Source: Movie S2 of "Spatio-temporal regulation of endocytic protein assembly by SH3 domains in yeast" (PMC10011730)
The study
The authors remove or mutate SH3 domains (protein-protein interaction domains) in endocytic proteins of living budding yeast, Saccharomyces cerevisiae, and use fluorescence microscopy to test what these domains do in clathrin-mediated endocytosis.

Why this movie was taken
Abp1 is a protein of the endocytic actin module, with an N-terminal actin-binding domain and a C-terminal SH3 domain. The movie compares two strains side by side. Left: full-length Abp1-eGFP. Right: Abp1(SH3Δ)-eGFP, which lacks the SH3 domain. Both are expressed from the endogenous gene; no drug treatment is mentioned. Grey-level signal is eGFP, so brightness reports where the tagged Abp1 is. Magenta arrowheads in the right panel were added by the authors. The printed clock runs from 00:00 to 01:00, read here as minutes:seconds, over 300 frames (about 0.2 s per frame, calculated). Scale bar 2 µm. Imaging was probably widefield epifluorescence; the exact mode and focal plane are not stated for this movie.

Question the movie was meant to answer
Does removing the SH3 domain change where Abp1 is found in the cell and how it behaves over time, or not?

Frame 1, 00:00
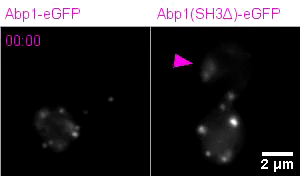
Budding yeast internalises plasma membrane at cortical sites where a clathrin coat assembles first and a burst of branched actin, nucleated by Arp2/3, then pulls the membrane into a tubule against turgor. Abp1 binds those filaments, so each eGFP spot should report a site in its brief actin phase. In earlier work, wild-type Abp1 patches last about 13 s (PMC4775215) or, with a C-terminal GFP, about 22 s (PMC4114835), moving inward as the vesicle pinches off and fading as the actin disassembles. Abp1's SH3 domain binds the kinases Ark1 and Prk1, which help take the coat and actin apart, and also Scp1 and Srv2/CAP (PMC4114835). The movie asks whether Abp1 needs this domain to stay confined to such patches and turn over normally.

At the start, both strains make Abp1 patches, so the SH3 domain is not required for recruitment. Patches crowd into what is probably the growing bud in each panel, as expected for polarised growth, with few in the presumed mother. The mutant has several brighter patches and two near the neck, but one cell per strain cannot establish a difference. At the arrowhead, mutant Abp1 forms a broad, hazy cortical accumulation, perhaps clustered or out-of-focus patches, or Abp1 on other actin; its behaviour over time should help distinguish these.

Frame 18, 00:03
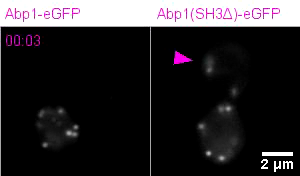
Abp1 patches turn over in both strains within three seconds, so removing the SH3 domain does not freeze actin assembly and disassembly in general. In the mutant, the brightest patch, near the neck, peaks early, then dims, spreads and shifts toward the neck before vanishing. That fits an actin coat coming apart around an internalised vesicle, though leaving focus would also blur it. Next to an existing patch at the neck, a new one appears and brightens, as expected when Arp2/3-driven assembly recruits more Abp1. Wild-type cells do the same: the isolated patch in the presumed mother fades away, while Abp1 accumulates in a patch within the cluster on the bud's side.

The arrowed mutant structure behaves differently. It persists and stays broad while a compact spot becomes distinct at its neck-facing end, and haze and spot together move about 0.3-0.4 µm along the mother's cortex, away from the neck, while the mother's outline stays put. An anchored endocytic site would not slide like this, so the structure is probably a composite of clustered actin that moves as a unit. Three seconds is still shorter than a normal patch lifetime.

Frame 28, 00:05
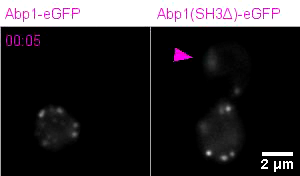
The arrowed mutant structure keeps travelling along the mother's cortex away from the neck, roughly another 0.3 µm, and its two components now separate by behaviour. The compact spot at its neck-facing end brightens as it travels, then loses its Abp1 within about a second, while the broad haze dims but persists. The spot fits a patch finishing its actin phase. The haze could be Abp1 on a longer-lived actin mass, perhaps like the clumps that form when Ark1/Prk1 activity is lost, or simply actin that is out of focus, although focus alone would not move it.

Elsewhere in the mutant, the patch on the bud's flank quickly blurs and loses more than half its brightness with hardly any inward shift, so disassembly or loss of focus fits better than a visible departure into the cell. On the opposite flank a patch sharpens and disappears in about a second, too briefly for a full actin cycle, so it probably crossed the focal plane. A new patch assembles near the bud tip. Wild-type cells turn over similarly: the innermost of the clustered patches disappears, the isolated patch weakens, and another, farther around the cortex, gains Abp1. Ordinary patches still cycle without the SH3 domain.

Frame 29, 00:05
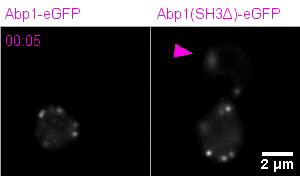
Less than a second passes, and the arrowed mutant actin mass neither disassembles nor resolves into ordinary patches. Its Abp1 gathers slightly into the middle of the haze, which shifts a little along the cortex away from the neck. The authors move their arrowhead the same way, so they may be following a mobile structure. Filaments could be rearranging or the mass drifting as a unit, but a small focus change could also do this, and so short a step cannot decide.

Elsewhere, existing patches continue their cycles. In the mutant bud, the weaker patch beside the bright one near the neck loses Abp1, and the blurred flank patch fades further, as expected if actin is disassembling there. The bright neighbour holds its Abp1, so adjacent sites are timed independently. In the wild type, the isolated patch weakens slightly while most peripheral patches persist. Nothing here separates ordinary patch turnover in the two strains.

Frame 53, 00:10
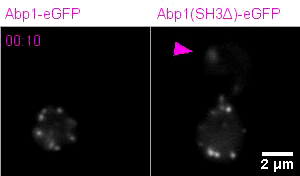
The arrowed mutant actin mass migrates as well as outlasting the short-lived spots within it. Abp1 concentrates into a compact focus in its middle at about 00:06, loses it within a second, and a broad, dimmer haze remains to 00:10, about 0.3 µm farther from the neck over this interval and about 1 µm since the start. That is roughly 0.1 µm per second along a mother cortex that itself stays still. The mass may be a mobile filament network, or several patches overlapping or firing in turn along the cortex. Ten seconds is still within a normal patch lifetime, so abnormal persistence is not yet shown, but this sustained lateral travel is unusual for an endocytic site.

Endocytic sites keep cycling in the mutant. On the mother's side of the neck a patch gradually loses Abp1, while on the bud's side new patches assemble beside a bright one that barely moves or dims. Near the bud tip, one patch appears to move inward and then sideways toward its neighbour, probably an internalised vesicle still carrying actin.

Wild-type cells behave alike: a patch on one side brightens briefly and fades as others assemble across the cell. Ordinary turnover therefore still does not distinguish the strains.

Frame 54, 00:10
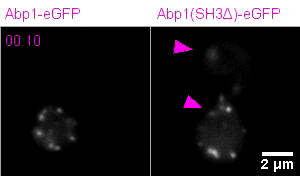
Within less than a second, most actin patches in both strains keep their Abp1, since this step is short compared with a patch's lifetime. The exception is the pair near the mutant's bud tip: their separate Abp1 spots now join into one elongated signal. This continues the sideways approach noted before and fits an internalised vesicle, still carrying actin, meeting a neighbouring site. New actin filling the gap, or simple overlap at this resolution, could look the same.

The authors now also mark a faint, slightly elongated Abp1 accumulation on the bud's shoulder beside the neck. It was already there and hardly changes, so its later behaviour must show why it matters. If it belongs to the same class as the first arrowed mass, such structures are not confined to the presumed mother. It could be Abp1 on a short filament bundle, perhaps a cable, or a weak patch seen obliquely. The first mass persists, slightly dimmer.

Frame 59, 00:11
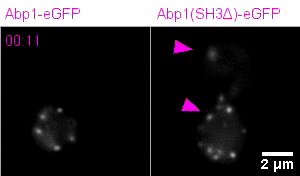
The second arrowed Abp1 accumulation now shows why the authors marked it: over about a second it changes from a faint streak on the bud's shoulder to a brighter, compact spot and slides roughly 0.3 µm along the cortex, away from the neck. It gains Abp1 before most of this movement, so actin is probably assembling on a structure that then travels. An ordinary endocytic site usually stays put in the membrane, then moves inward. Sideways travel instead suggests poorly anchored actin, or a released vesicle skirting the cortex, although staggered assembly at adjacent sites could mimic motion.

Near the bud tip, the elongated signal breaks into at least three dimmer spots that spread apart. This weakens the earlier idea of a vesicle merging with a neighbour and favours transient overlap or a shared actin mass coming apart.

The first arrowed mass tightens while holding about the same total Abp1, so it is not simply decaying. Wild-type patches lose close companions while the main ones barely shift, with no comparable sliding here.

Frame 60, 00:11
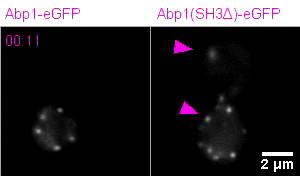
The second arrowed Abp1 structure keeps travelling along the mutant bud's cortex, moving roughly another 0.15-0.2 µm away from the neck in about a fifth of a second, a faster burst than in the second before. The bright patch beside it stays put, so drift of the cell cannot explain the shift. Abp1 remains in one compact spot of similar brightness and leaves no obvious signal behind. This weakens the idea of staggered assembly at adjacent sites and favours a moving actin-bearing structure. Its path hugs the bud's edge rather than heading inward, so this may be poorly anchored actin or a vesicle skirting the cortex; the propelling force is not visible.

At the bud tip, the innermost of the three separated spots blurs while its two cortical neighbours remain. A fifth of a second is too short for an actin coat to disassemble, so this spot, which may sit on an internalised vesicle, has more likely shifted or slipped out of focus. The first arrowed mass persists with little change, and wild-type patches hold their positions and Abp1.

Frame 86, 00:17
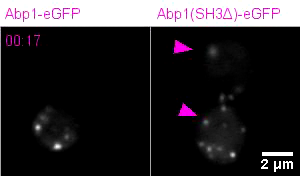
Wild-type cells now show a fuller endocytic cycle. One patch, probably a vesicle leaving the membrane, moves about 0.3 µm inward as it loses Abp1, and two others fade. Meanwhile one site gains Abp1 strongly, and a new patch on the bud's side replaces its dimming neighbour.

The mutant cycles too. A spot near the bud tip assembles within two seconds and then disperses, and new patches form around the neck. The bright patch beside the neck, stationary until now, dims gradually and shifts about 0.4 µm toward the neck axis, as an internalised vesicle shedding actin might.

The second arrowed structure slows sharply, creeping only about 0.2 µm along the cortex in five seconds, after covering about 0.6 µm in its first second or so. It dims and blurs by 00:13, then becomes compact again, so its travel is intermittent and its actin may be rebuilding, unless focus changed. The first mass dips in brightness around 00:13 and recovers by 17 s, near the top of the normal patch range. Recovery of Abp1 at that age strengthens the case for renewed or longer-lived actin, though successive overlapping patches remain possible.

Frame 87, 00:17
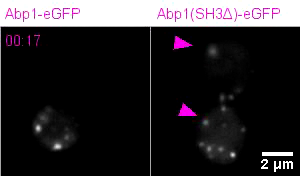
Neither arrowed mutant structure changes appreciably in this fraction of a second, so their actin is neither disassembling nor sliding fast enough to show. The first mass stays a broad Abp1 accumulation on the mother's cortex. The authors step their arrowhead farther from the neck, but the mass barely moves, so the marker probably catches up with earlier slow drift, and its steps should not be read as motion. The second structure remains a compact spot at the bud's edge, which fits the slowing already seen.

Between the patches near the bud tip, a faint, smeared Abp1 signal becomes a rounder, slightly brighter spot. This may be Arp2/3-driven actin building at a new site, although a small focus shift could do the same. The neck patches and the main wild-type patches hold their Abp1, as expected over a step much shorter than an actin cycle.

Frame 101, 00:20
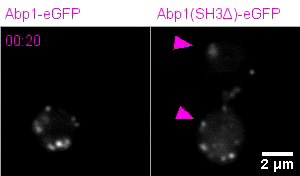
Both strains start new endocytic actin phases as older patches finish. In the mutant's presumed mother, a compact patch assembles on the cortex opposite the first arrowed mass, brightening over about two seconds without moving, as expected for an anchored site. Because this patch is sharp, the mass's breadth cannot be blamed on the whole mother lying out of focus, although the mass could sit at another depth. It persists to 20 s, slightly elongated, which further favours longer-lived or repeatedly renewed actin.

In the mutant bud, the second arrowed structure creeps about another 0.15 µm along the cortex. On the opposite flank, a dimming Abp1 spot apparently travels inward and tipward by almost 1 µm, probably an internalised vesicle, though it nearly disappears midway and may not be one object. Near the tip, one patch disperses within a second while another assembles.

In the wild type, one bright flank patch loses Abp1, the other bright patch shifts about 0.2 µm inward, and new sites appear, so normal internalisation continues there.

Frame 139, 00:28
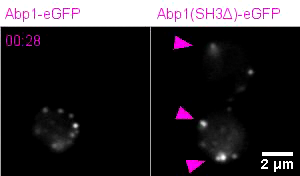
In the mutant, Abp1 now builds up at a fixed place instead of travelling. The second arrowed structure stops sliding and gains Abp1 steadily for about eight seconds, ending bright and slightly elongated toward the bud's interior. Followed since at least 00:10, it is still strengthening at an age when normal patches usually fade, so actin assembly is probably outpacing disassembly, although a new site starting at the same spot could look similar. The authors also mark the bud tip, where one patch stays put and brightens while a neighbour assembles beside it at about 00:22. This pair is younger, so excess persistence is not yet shown.

The first mass, at 28 s, outlasts a normal patch. It also gains Abp1 and finishes its journey, about 1.5 µm along the cortex from where it began, as a comet: a compact leading head with a haze fading back toward the neck. A tail of actin behind a moving head fits assembly that is poorly coupled to the membrane, although an out-of-focus stretch of cortex could trail in the same way.

Not every mutant site stalls: on the flank below the second structure, a patch stretches inward, an inner spot separates, and it disperses by about 00:25, as a released vesicle would. In the wild type, older clusters disperse within seconds while an opposite-flank patch gains Abp1 strongly, so brightness alone does not distinguish the strains.

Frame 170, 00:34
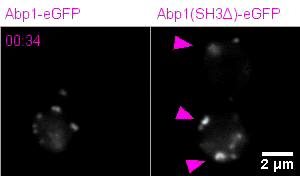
The two arrowed Abp1 structures in the mutant bud keep their actin but reorganise it rather than clearing it. The second, now followed for about 24 s, develops a weak companion on its tip-facing side; its bright part then elongates and shifts roughly 0.2 µm back toward the neck. This reversal argues against a steady one-way journey and fits actin being rebuilt within a cluster, though a new site beside the old one could look similar. At the bud tip, the paired patches coalesce by about 00:30, then become arched and dimmer, probably through uneven disassembly or partial separation. The first mass stops advancing and, by 34 s, its head and tail have rounded into one diffuse accumulation, so whatever carried it along the cortex has ceased while its actin remains.

Normal clearance continues alongside: the compact patch on the mother's opposite side blurs and disappears within about four seconds, while another assembles at her far end. On the bud's flank, diffuse Abp1 resolves into linked spots within a second, faster than assembly alone would suggest, so focus probably contributes.

In the wild type, a lower-flank patch appears and fades within about five seconds as new sites assemble near the neck.

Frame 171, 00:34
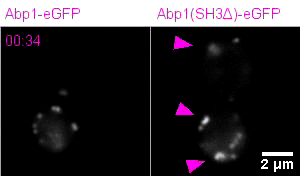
Over less than a second, the mutant's long-lived actin structures hold their Abp1 without appreciable movement, so they are neither collapsing nor being rapidly propelled. The second arrowed structure keeps its bright elongated part and weaker tip-facing companion at nearly the same spacing. The authors move its arrowhead toward the neck, but the structure itself hardly shifts, so they are probably catching up with the earlier reversal. The arched patch at the bud tip and the mother's diffuse mass also persist.

The linked spots on the bud's flank become a more even row about 0.8-0.9 µm long: the neck-facing spot dims slightly while faint Abp1 fills the gap. Actin may be redistributing between neighbouring patches or lying along a short filament bundle, but a small focus change could blur separate patches together just as well. The main wild-type patches stay in place, as expected over so short a step.

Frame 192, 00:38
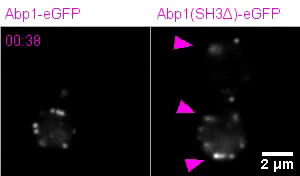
The second arrowed structure in the mutant loses most of its concentrated Abp1, so its long actin phase is not simply locked in place. Its bright part rounds up, dims over about three seconds, then spreads into a weak streak reaching from the bud's shoulder toward the neck axis; the companion fades too. Actin disassembly around a released vesicle or a loosening cluster would fit, as would partial loss of focus. If it was one object, it has carried Abp1 for about 28 s so far, and a weak signal remains.

At the bud tip, Abp1 is reorganised instead of cleared: the arched patch compacts and its peak brightens, then it extends along the cortex, while total Abp1 there stays about level. That favours redistribution among adjoining sites, or renewal matching loss, over internalisation. The flank row breaks up within a second. Its inner spot approaches a cortical patch and disappears, which argues against a stable bundle. The mother's mass persists at 38 s, while a stationary patch near her neck steadily gains Abp1.

In the wild type, one flank patch fades within about two seconds, and the neck-side cluster brightens, then splits into dimmer parts.

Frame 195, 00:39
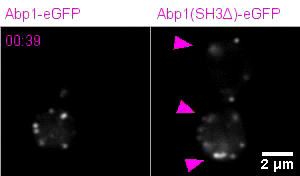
The wild-type cell now compacts and moves actin at its neck-side cluster: within about 0.6 s, two adjoining Abp1 spots become one bright patch, displaced roughly 0.3 µm inward and away from a dimming neighbour. A vesicle pulled from the membrane could carry its actin this way, but the jump may partly reflect one spot fading while the other gains Abp1, or the two overlapping. Rapid merging of neighbouring patches is therefore not peculiar to the mutant; persistence remains the more telling difference.

In the mutant, the second arrowed structure continues coming apart, its weak streak breaking into two dim spots, which fits a loosening actin cluster better than a single intact vesicle. The bud-tip actin stays on the cortex while Abp1 evens out along its length, probably as adjoining sites exchange dominance. On the mother's flank, a faint patch that had been assembling before it dimmed briefly becomes visible again in the same place, more likely a return to focus than a new site. Her diffuse mass persists, slightly dimmer, at 39 s.

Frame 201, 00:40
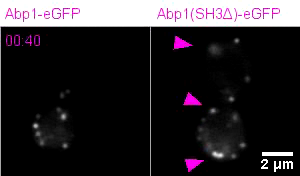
The second arrowed structure in the mutant regathers its Abp1 and resumes travelling: the inner dim spot condenses, slides roughly 0.6 µm along the bud's shoulder toward the neck in just over a second, and brightens late. The nearby neck patches barely move, so actin is being carried or rebuilt on something mobile. In earlier work, released vesicles ride actin cables from daughter toward mother (PMC4775215), so this direction could reflect capture by a cable, though no cable is labelled here. If it is the same object, its dimming was not final disassembly; a new site or a return to focus remains possible.

Lateral travel is not peculiar to the mutant: in the wild type, a faint patch glides about 0.5 µm along the cortex toward the bright neck-side patch, and one of its paired flank patches moves away from its neighbour and dims, as a released vesicle might. Persistence remains the better difference, with the mutant's bud-tip actin staying bright and cortical and the mother's diffuse mass still present at 40 s.

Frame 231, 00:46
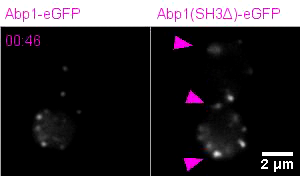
The second arrowed structure in the mutant slides about 0.35 µm into the neck region within two seconds, then stalls, dims and becomes slightly elongated. Its actin is probably loosening where it stopped. If it is one object, it has carried Abp1 for at least 36 s. At the bud tip, Abp1 drops unevenly from one end of the cortical bar, leaving a compact, bright spot at the other. Actin has occupied this site for over 20 s, now exceeding the usual patch lifetime, though successive neighbouring sites could prolong the signal. The mother's diffuse mass also persists, at 46 s.

Ordinary clearance continues beside them: a patch near the bud tip disappears within two seconds, two mother patches fade, and one bud-flank patch gains Abp1 and elongates.

In the wild type, the bright neck-side patch moves about 0.5 µm sideways and loses its Abp1 within four seconds, probably as a released vesicle uncoats. Wild-type actin thus also travels, but clears soon afterward, supporting persistence as the difference.

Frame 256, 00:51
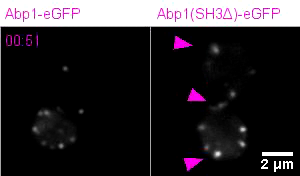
The second arrowed structure in the mutant does not simply loosen where it stalled. Its compact head creeps about 0.2 µm farther along the neck region while a weaker tail stays behind, so by 00:51 Abp1 lies along a streak roughly 1 µm long. This resembles the actin tails seen in other mutants when assembly is poorly coupled to the membrane, though a chain of adjoining patches could look the same. If it is one object, it has kept its actin for at least 41 s.

At the bud tip, Abp1 stays compact, bright and fixed on the cortex, so actin is probably being renewed there without internalisation. The mother's mass gathers into a tighter spot at 51 s.

Elsewhere in the mutant, a flank patch steadily gains Abp1 without moving. The neck patch, which had held still on the cortex for about 16 s, shifts about 0.3 µm toward the mother and dims, as a released vesicle would. In the wild type, an isolated patch clears within two seconds and new sites assemble around the bud.

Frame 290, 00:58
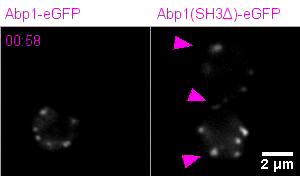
The second arrowed structure in the mutant loses most of its concentrated Abp1. The nearby neck patch stretches toward it, splits and dims by 00:53, and by 00:55 weak spots form a chain. By 00:57 a faint line reaches a new patch on the mother's flank. This could be Abp1 on an actin cable, or weak sites along her cortex; because the chain follows the mother's edge, this late part may lie on her side of the neck. With contributions now mixed, treating it as one 48 s object is uncertain.

The bud-tip patch loses about half its Abp1 and shifts about 0.3 µm along the cortex, so actin there is now being removed faster than it is replaced. The mother's mass persists, elongating, and a second faint haze gathers on her flank, near where the mass began the movie, so such hazy accumulations can form anew there.

A neighbouring mutant flank patch, which had kept its Abp1 on the cortex for about 23 s, finally stretches and moves about 0.3 µm inward, as internalisation predicts. The patch above it elongates along the cortex and a new one assembles near the tip. Internalisation therefore does not require the SH3 domain, though this site was slow to leave. In the wild type, both isolated patches clear while bud sites continue cycling.

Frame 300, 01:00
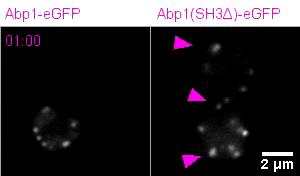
By the movie's end, Abp1 without its SH3 domain still follows internalising actin while some sites fail to clear. On the mutant bud's flank, the patch that had begun moving inward travels another 0.6 µm or so inward and tipward, dimming as it nears a neighbour, as a released vesicle losing actin would. The bright patch above it holds its shape for over a second, then abruptly separates into a compact cortical spot and a fainter inner one, perhaps another vesicle leaving.

The second arrowed streak rounds into a spot beside its neighbour, so a row of discrete sites now looks likelier than a cable. The mother's mass compacts and persists at 60 s. The bud-tip patch is still on the cortex after about 40 s, holding about a third of the Abp1 it had at its peak near 00:30 and no longer falling, so clearance there is slow and incomplete.

In the wild type, one patch disperses within about a second as another gains Abp1. Together this suggests the SH3 domain is dispensable for recruitment and internalisation but promotes timely actin clearance at some sites, perhaps through Ark1/Prk1, though one cell per strain cannot establish this.

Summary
In budding yeast, Arp2/3-nucleated actin drives membrane inward at cortical endocytic sites, and Abp1 binds those filaments, so each Abp1 patch reports a site's actin phase. Both strains assemble and clear patches within seconds throughout, mostly in the presumed bud, and some patches move inward while dimming, as released vesicles would (wild type by 00:17, mutant by 01:00).

Alongside this normal cycling, three marked actin structures in the mutant persist. A hazy mass on the presumed mother's cortex is already there at 00:00, migrates about 1 µm away from the neck by 00:10 and about 1.5 µm by 00:24-00:28, when it resembles a comet with a leading head and a fading tail; it then stops, and is compact at 01:00. A second structure travels about 0.9 µm from the neck by 00:20, strengthens to about 00:30, reverses by 00:34, dims at 00:38, then travels neckward until its identity becomes uncertain near 00:58. Bud-tip Abp1 peaks near 00:30, forms a cortical bar at 00:39 and is still present at 01:00 with about a third of its peak signal. Actin there is probably renewed or cleared late, though successive neighbouring sites could prolong the signal.

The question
The movie answers partly. Abp1 without its SH3 domain still goes to cortical patches, so the domain is not needed for recruitment, and the overall distribution looks similar (00:00, 00:20, 01:00). Behaviour over time does appear to change: a subset of structures keeps Abp1 well beyond the 13-22 s reported for wild-type patches (PMC4775215, PMC4114835) and shifts along the cortex (marked structures, 00:00 to 01:00), while most sites turn over within seconds. Followed spot by spot, no wild-type patch here lasts much beyond 20 s, whereas the mutant has several at 22-26 s and two near 40 s. An unmarked mutant flank site also held its Abp1 for about 23 s before moving inward. Persistence is the stronger difference, because one wild-type patch also glides sideways at 00:40. One cell per strain, unknown focal depth and overlapping sites leave the frequency, cause and continuity of these structures unproven.

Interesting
1. The first mass migrates along a stationary mother cortex with a comet-like tail, and the second structure moves intermittently and reverses. Their actin may be poorly coupled to the membrane, or they may be chains of sites firing in turn. Confidence is low to moderate. Two-colour imaging with Sla1 and fast z-stacks would show whether one coat moves; Latrunculin A would test whether travel needs actin assembly.

2. Persistent and normally clearing sites coexist in one mutant cell. Disassembly may fail only where actin is dense or sites crowd together, perhaps through weaker local Ark1/Prk1 recruitment, although losing the kinases' localisation alone was reported to have only mild effects on endocytic reporters (PMC4114835). Coexistence is fairly clear, the cause a guess. Measuring many patch lifetimes with tagged Ark1 and Prk1 would test it.

3. The bud-tip Abp1 shifts between a bar and a compact spot without obvious internalisation. Adjoining sites may seed actin for one another, or one site may stall. Confidence is low. Super-resolution imaging of coat and actin, with photobleaching recovery, would separate renewed assembly from retained Abp1.

